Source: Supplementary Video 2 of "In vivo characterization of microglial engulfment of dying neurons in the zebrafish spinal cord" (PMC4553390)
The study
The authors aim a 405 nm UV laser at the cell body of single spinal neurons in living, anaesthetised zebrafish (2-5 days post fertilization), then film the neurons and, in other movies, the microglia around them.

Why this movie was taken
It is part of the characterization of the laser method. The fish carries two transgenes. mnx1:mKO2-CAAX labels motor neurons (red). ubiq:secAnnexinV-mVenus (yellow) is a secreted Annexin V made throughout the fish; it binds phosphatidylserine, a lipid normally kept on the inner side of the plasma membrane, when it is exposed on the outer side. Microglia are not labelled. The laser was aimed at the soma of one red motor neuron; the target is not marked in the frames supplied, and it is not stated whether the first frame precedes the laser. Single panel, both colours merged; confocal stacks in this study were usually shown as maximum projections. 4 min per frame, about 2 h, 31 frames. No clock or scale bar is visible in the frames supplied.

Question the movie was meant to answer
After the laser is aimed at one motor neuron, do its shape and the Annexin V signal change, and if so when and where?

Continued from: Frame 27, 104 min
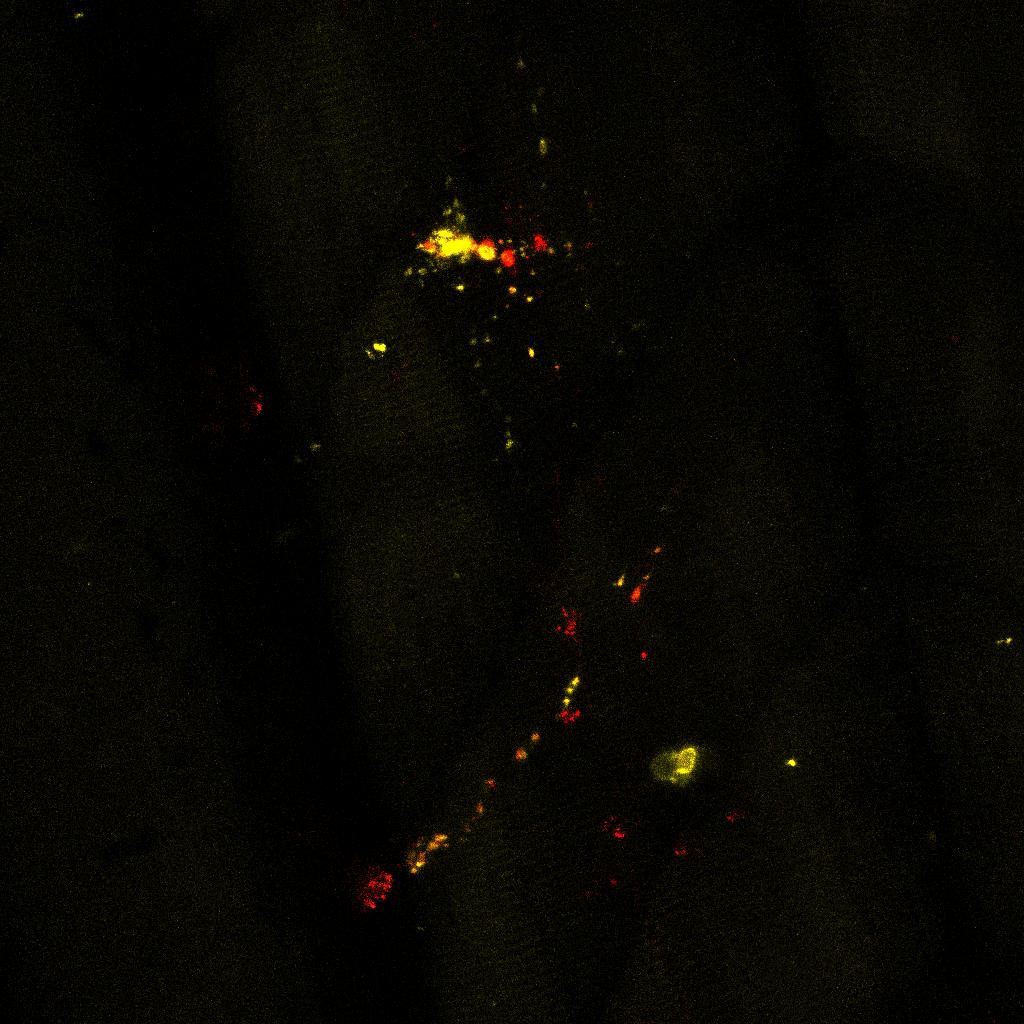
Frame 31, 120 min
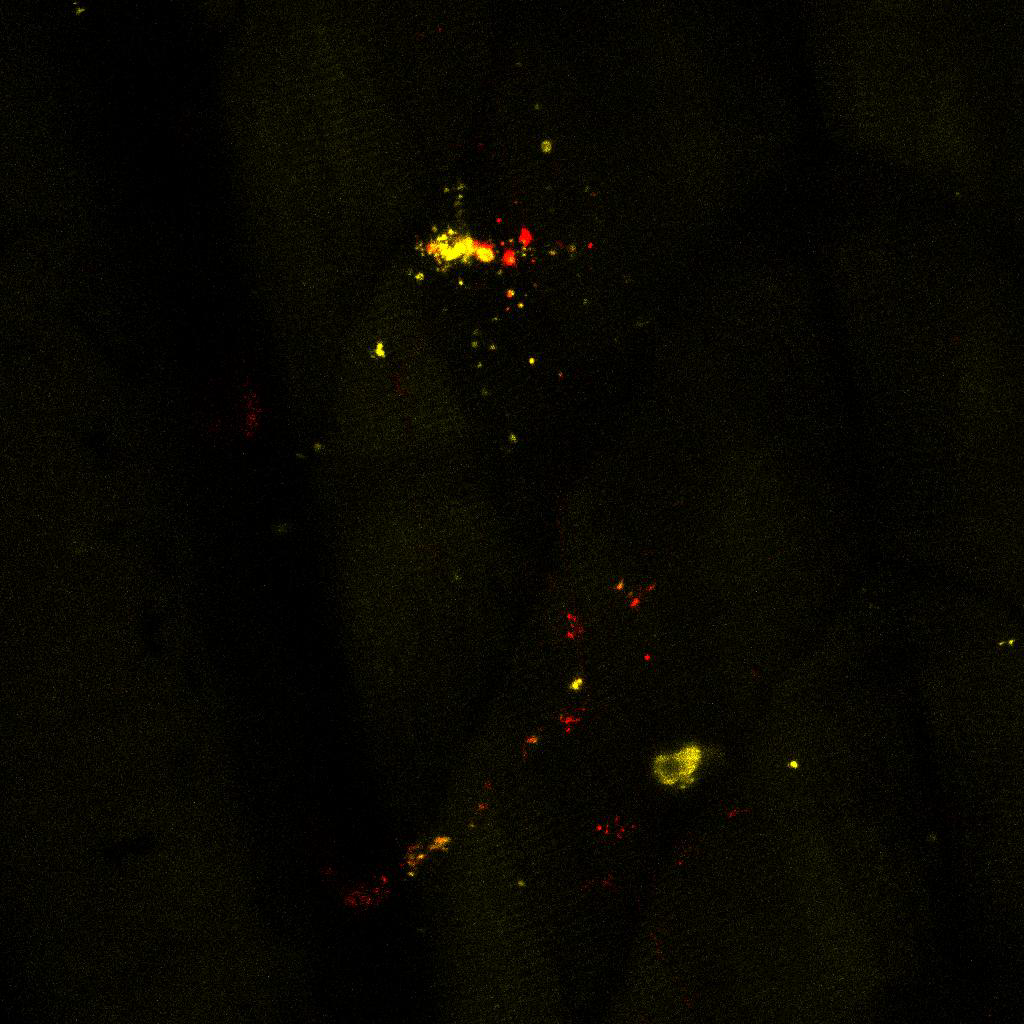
The motor neuron has passed its fast collapse and is now slowly compacting and losing debris. Its Annexin V-bright soma becomes slightly more granular but stays in place beside the rounded neurite swelling, so this corpse is not cleared by the end of the two-hour movie. The outer mKO2-only piece shifts a little toward the soma and stops.

Axonal remnants thin further. The string of Annexin V beads draws together into one clump by 116 min, the proximal muscle piece splits into smaller granules, and the mid-axon beads become fainter and ragged. Membrane rounding or handling by an unseen phagocyte could do this.

The patch beyond the axon's end looks dim and flattened from 112 min, still without Annexin V. It has brightened and dimmed repeatedly throughout, so a change of depth or bleaching is as likely as disintegration.

The off-axon Annexin V-positive cell gains signal, most clearly at 120 min, around the same darker compartment. It neither shrinks steadily nor breaks up, which argues against a rapid death like this neuron's.

Overall, the order is soma damage with dendrite beading and the first phosphatidylserine exposure within minutes, exposure spreading along the axon, then axon fragmentation as exposure reaches its far end, and partial debris loss.

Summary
A healthy motor neuron keeps phosphatidylserine on the inner leaflet of its plasma membrane. At 0 min this cell was intact and had no detectable Annexin V. By 4 min its soma had lost about three-quarters of its marker, so the laser probably fired just after the first frame; the soma did not measurably shrink at this stage. By 8 min its dendrites were beading and a first faint Annexin V signal lay on the soma rim and adjoining neurite. It was plain there by 12 min and rose steadily through 24 min, then followed on the dendrites. It reached the muscle-level axon by about 40 min, passed mid-axon by 56-64 min, gained little ground from 72 to 80 min, then labelled the whole last stretch, including the swollen end, at 84-88 min. The axon was thin and uneven before this, but beaded and broke along much of its length only at 84-88 min. Debris was then lost or rearranged, while the soma remained as a compact, Annexin V-bright corpse at 120 min. Spreading energy failure or calcium overload, followed by cytoskeletal breakdown, would explain this order, but neither was measured.

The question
Yes: both shape and Annexin V signal change, and the movie shows the order and place clearly for this one neuron. Dendrite beading and the first faint Annexin V on soma and neurite both appear by 8 min, so the 4 min interval barely separates shape change from exposure. The soma loses its smooth outline later, around 20-24 min. Annexin V then moves outward along the axon (40, 56-64 and 84-88 min), which fragments from 84 min. The movie only partly explains the cause. The target and pulse time are not marked, there is no unirradiated control neuron, and Annexin V cannot separate regulated exposure in apoptosis from entry through a ruptured membrane. Annexin V-positive structures beside the soma that lack mKO2 also appear at 4-8 min, so the beam may have damaged more than one cell. Focus changes limit timing where the axon leaves the imaged depth.

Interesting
1. Annexin V crept down the proximal axon from about 40 min, then labelled the last stretch almost at once as the axon broke. Exposure came well before breakage proximally but coincided with it distally. In cultured axons exposure and breakage can be separated by removing calcium or by blocking mitochondrial ATP synthesis [PMC6214901]; severed zebrafish lateral-line axons begin to fragment only about three hours after the cut [PMC3780720], later than here, so damage at the soma may send a faster signal than disconnection alone. I am fairly sure of the order, not of the mechanism. Axonal calcium and ATP sensors, calpain or caspase inhibition, or cutting the axon ahead of the front would test it.

2. mKO2-only material near the arbor moved toward the soma, then outward, and broke up. An unseen phagocyte may carry it, with acidity dimming mVenus, though the clump had little Annexin V from the start. Confidence is moderate for the movement and low for the carrier. Labelled microglia and a pH-stable Annexin V tag would help.

3. An Annexin V-positive cell appeared off the axon at 64 min, brightened quickly, changed shape and persisted around a darker compartment. It could be dying independently, or be a phagocyte that took up Annexin V-coated debris. Its identity is unknown; macrophage, skin and muscle markers with a death dye, in irradiated and control fish, would distinguish these.

